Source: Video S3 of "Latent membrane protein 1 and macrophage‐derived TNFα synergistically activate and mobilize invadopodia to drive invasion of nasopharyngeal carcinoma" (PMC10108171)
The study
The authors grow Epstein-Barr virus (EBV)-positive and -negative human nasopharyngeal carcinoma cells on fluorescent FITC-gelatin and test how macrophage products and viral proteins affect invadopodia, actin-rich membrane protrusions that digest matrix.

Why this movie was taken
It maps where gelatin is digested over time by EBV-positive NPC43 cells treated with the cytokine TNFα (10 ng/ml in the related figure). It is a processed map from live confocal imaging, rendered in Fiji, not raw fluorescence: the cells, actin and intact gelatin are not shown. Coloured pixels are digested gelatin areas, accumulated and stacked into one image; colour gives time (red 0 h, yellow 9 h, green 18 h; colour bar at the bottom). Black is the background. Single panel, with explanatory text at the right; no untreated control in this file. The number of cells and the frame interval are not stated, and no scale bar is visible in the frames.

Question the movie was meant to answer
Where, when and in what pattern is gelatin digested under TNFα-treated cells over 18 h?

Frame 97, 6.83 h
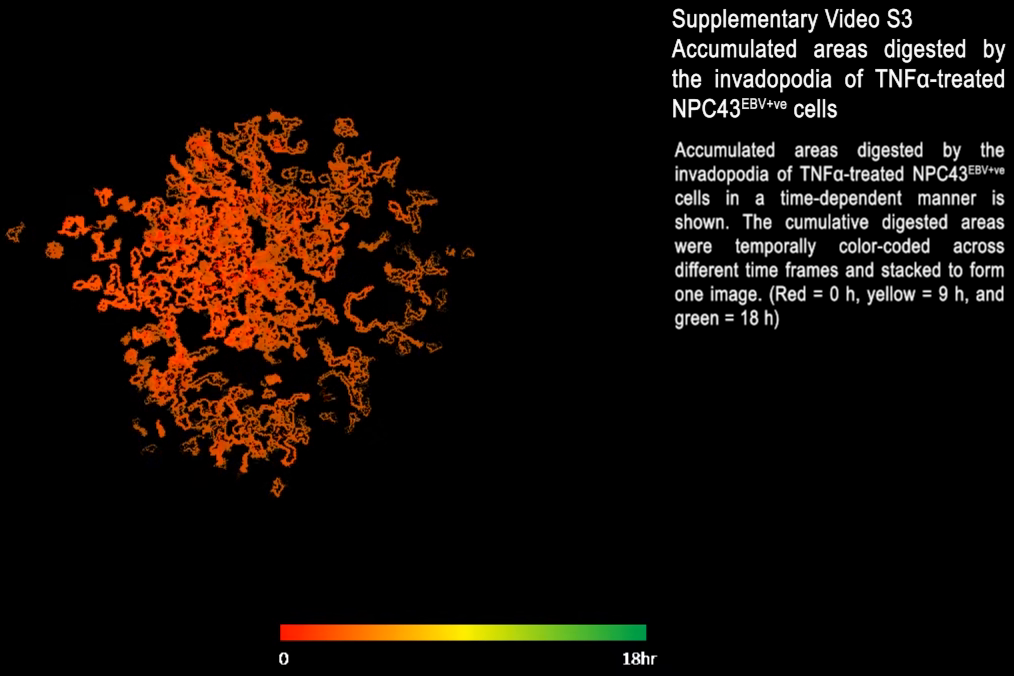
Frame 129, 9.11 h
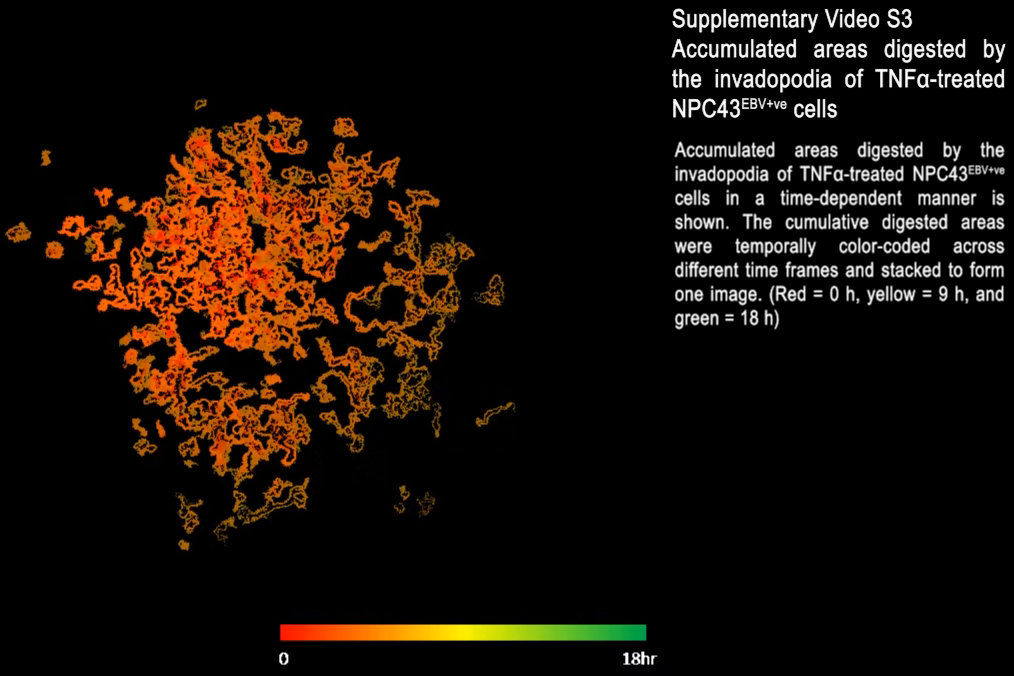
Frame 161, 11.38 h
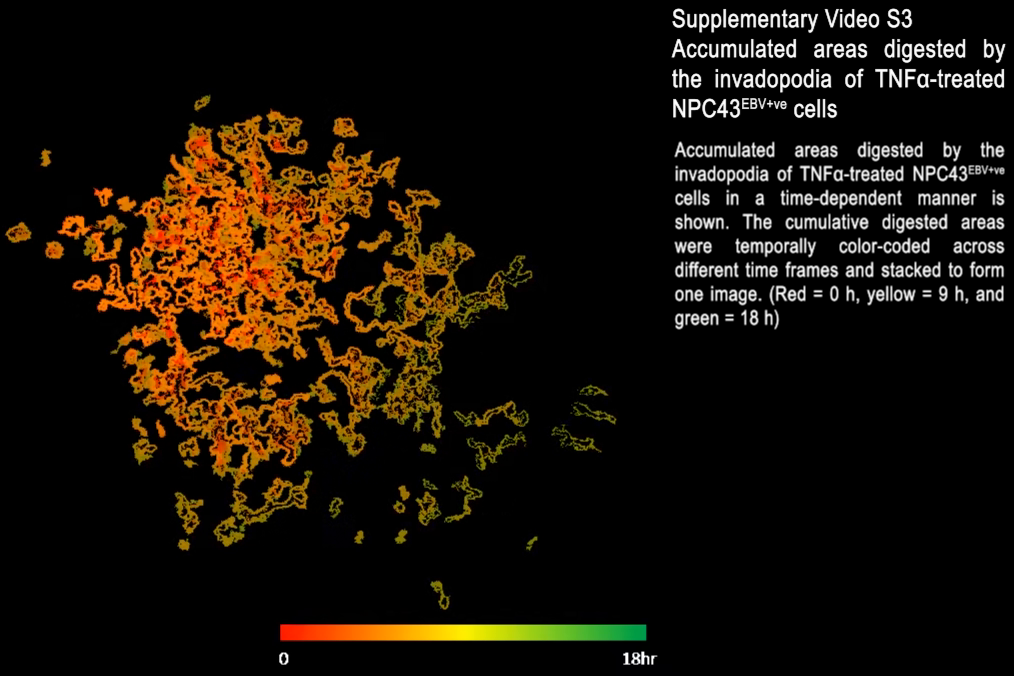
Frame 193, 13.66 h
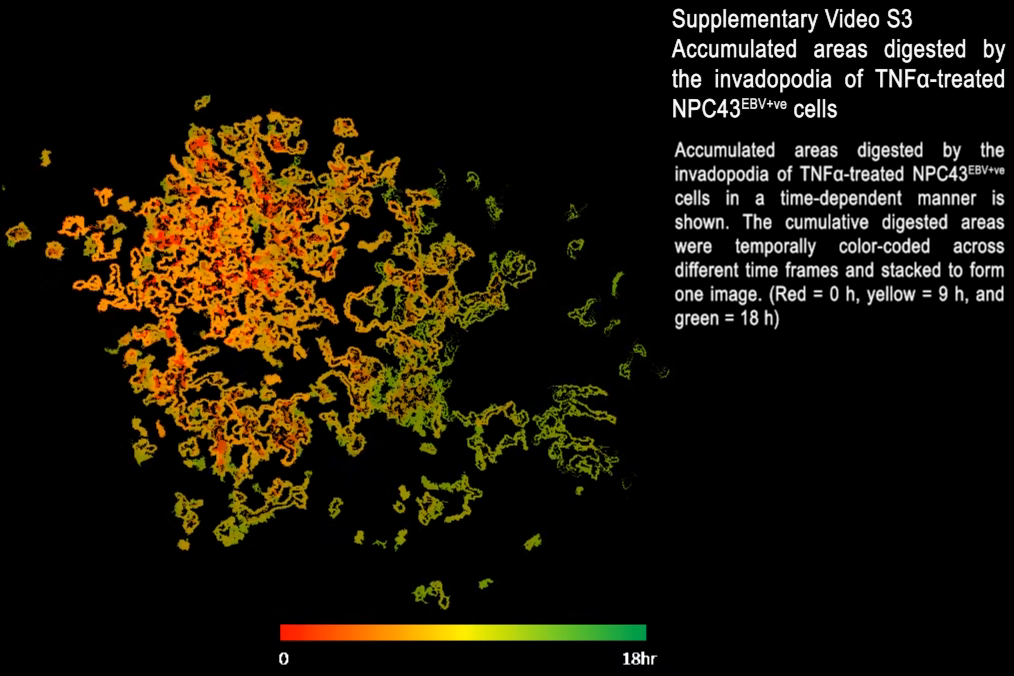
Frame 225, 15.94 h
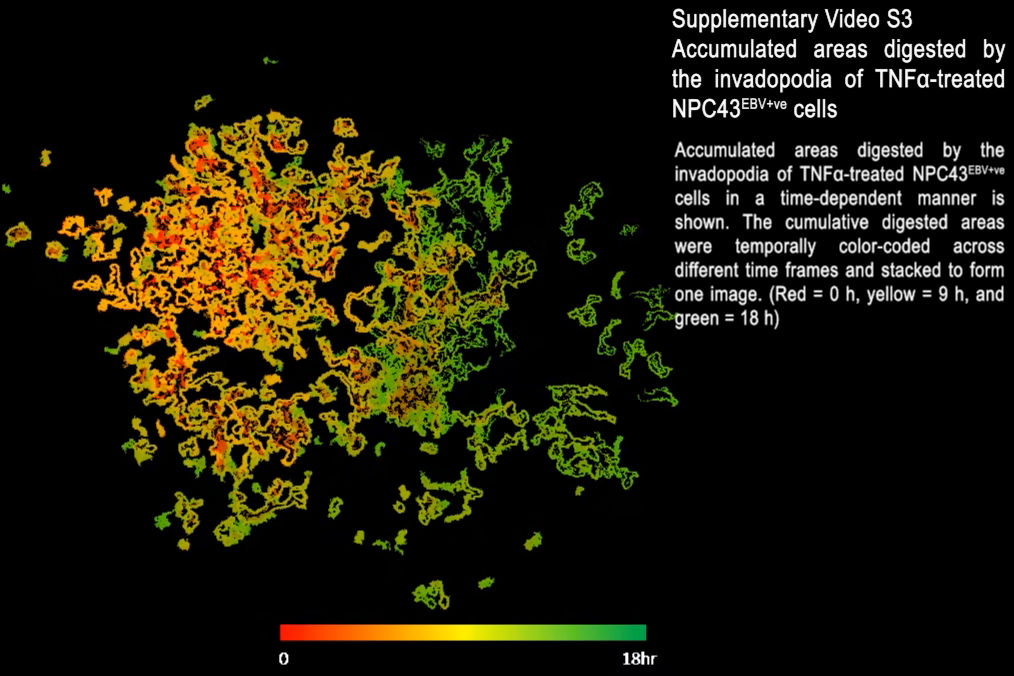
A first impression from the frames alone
Several near-parallel tracks grow inward together. Between about 10 and 11.4 h several short strips of similar orientation appear side by side and lengthen together. Independent random wanderers would not be expected to align. Notes from Video S5 place actin dots at the inner ends, so the strips look like streaklines of a shared rearward movement. That would couple invadopodia to retrograde flow or to parallel stress fibres, much as focal adhesions can slide. The alignment is seen; the coupling is inferred.

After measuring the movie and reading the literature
Three invadopodia move inward from cell edge
In one TNFα-treated cancer cell, three matrix-digesting actin dots that appeared just inside the edge moved inward in nearly the same direction and left parallel digested strips; other tracks born near that cell's edge also tended to grow inward, but what drives them is untested.

First, what is missing: no myosin inhibition, flow marker or second cell is available, so the proposed coupling to actin flow is untested, and every count below comes from one cell.

The strips are real digestion tracks. In S3 three start at their outer ends and extend leftward, nearly parallel, until they meet and branch. Video S5 shows the same place with LifeAct. Bright actin dots appear just inside a thick actin cable at the margin, and each leaves a dark strip as it moves inward.

All three dots travel at 159 to 163 degrees in the first phase, with inward slopes of 6.4 to 6.5 px per 5 min. Their starts are staggered and their small steps correlate weakly (0.13 to 0.36), so they share a drift and are not locked together.

The first reader misjudged the margin. It is retreating while the strips form, at 5.6 to 9.2 px per 5 min. Pushing by the edge is not the whole account: when the cell spreads again, two of three dots continue inward at similar speed (the third splits and its track is lost), and dot and edge steps do not follow each other. Visible actin bundles do not travel with the dots, and no stress fibres lie along the strips.

Is this a local accident? In S3, 17 of 30 isolated tracks born near the edge grew within 60 degrees of inward and 4 outward (mean cosine 0.39, p=0.001 against a null confined to the cell); without this site, 14 of 27 and 4 (p=0.005). Deeper tracks gave 7 and 8 of 24. Against a contraction account, the bias is significant where the edge advances (8 of 14, p=0.02) but not where it retracts (4 of 9, p=0.13). The depth limit was chosen after a first look, the p values are uncorrected, and the edge masks and timing are approximate.

So a modest inward tendency of edge-born tracks is supported in this cell. Contractile or retrograde cortical motion is my preferred inference, only slightly ahead of self-propulsion biased away from the edge.

The source paper prints this site in Figure 2C as branching and measures displacement and lifetime. In the passages I found, direction relative to the edge is not described. Motile invadosomes are known (PMC5773524), and centripetal sliding is known for focal adhesions (PMC11217342, abstract opening). What is left as new is the direction and its dependence on distance from the edge: a modest new case of a known kind.

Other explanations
(a) Self-propulsion by asymmetric actin assembly, as the authors propose, with a bias away from the edge. For: 2 of 3 dots continue inward after the edge reverses; dots split; bias persists at advancing edge (8 of 14). Against: does not by itself explain a bias limited to edge-born tracks. Untested. About 0.35.
(b) Geometry: an edge-born dot can only go inward. A null confined to the cell gives mean cosine about 0 versus 0.39 seen; but cell masks are approximate and S2-S3 registration peaks at 0.65, with best-match times up to about 20 frames off the predicted ones. About 0.15.
(c) Parallel stress fibres as rails: none seen along the strips; the cable lies across them. About 0.03.
(d) Scratch, stretching or film drift: gelatin is intact before the dots arrive, tracks stay in place, dots sit at the growing ends. Numerical drift test was too noisy. About 0.02.
(e) Chance alignment of three neighbours: about 0.05.

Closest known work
Nearest opened: PMC10108171 (source): same strips in Fig 2C; mobility and branching reported. Left as new: common inward direction and its dependence on distance from the edge, in one cell.
PMC5773524 (opened): invadosomes of Src-transformed NIH cells are motile; liprin-α1 silencing slows them, proposed to reduce degradation. Passages read do not analyse direction relative to the edge.
PMC4103095 (opened by keyword): invadopodia tracking, distance to edge and degradation; no directional result in those passages.
PMC8130409 (opened by keyword; only references returned).
PMC11217342 (abstract opening only): centripetal sliding of focal adhesions after local contractility; a different structure.
PMC5062568 (abstract opening only): directional flow of podosome components within clusters.
PMC5765046 (abstract opening only): podosome rosettes arise by fission.

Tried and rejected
A first birth-direction analysis gave a stronger near-edge bias (cosine about 0.6) but also a bias in the deepest tracks (0.32, n=17, p=0.03); its regions could merge with interior tracks and pull directions inward, so I replaced it with isolated births and a null confined to the cell (32 versus 37). Edge-pushing as the full account: rejected, because 2 of 3 dots continue after the edge reverses, dot-edge step correlations are -0.09, 0.43 and -0.27, and the retracting subset is not significant (4 of 9, p=0.13). Phase correlation of the gelatin for drift: too noisy. Time-coloured maps of S1 and S8a: too coarse to measure.

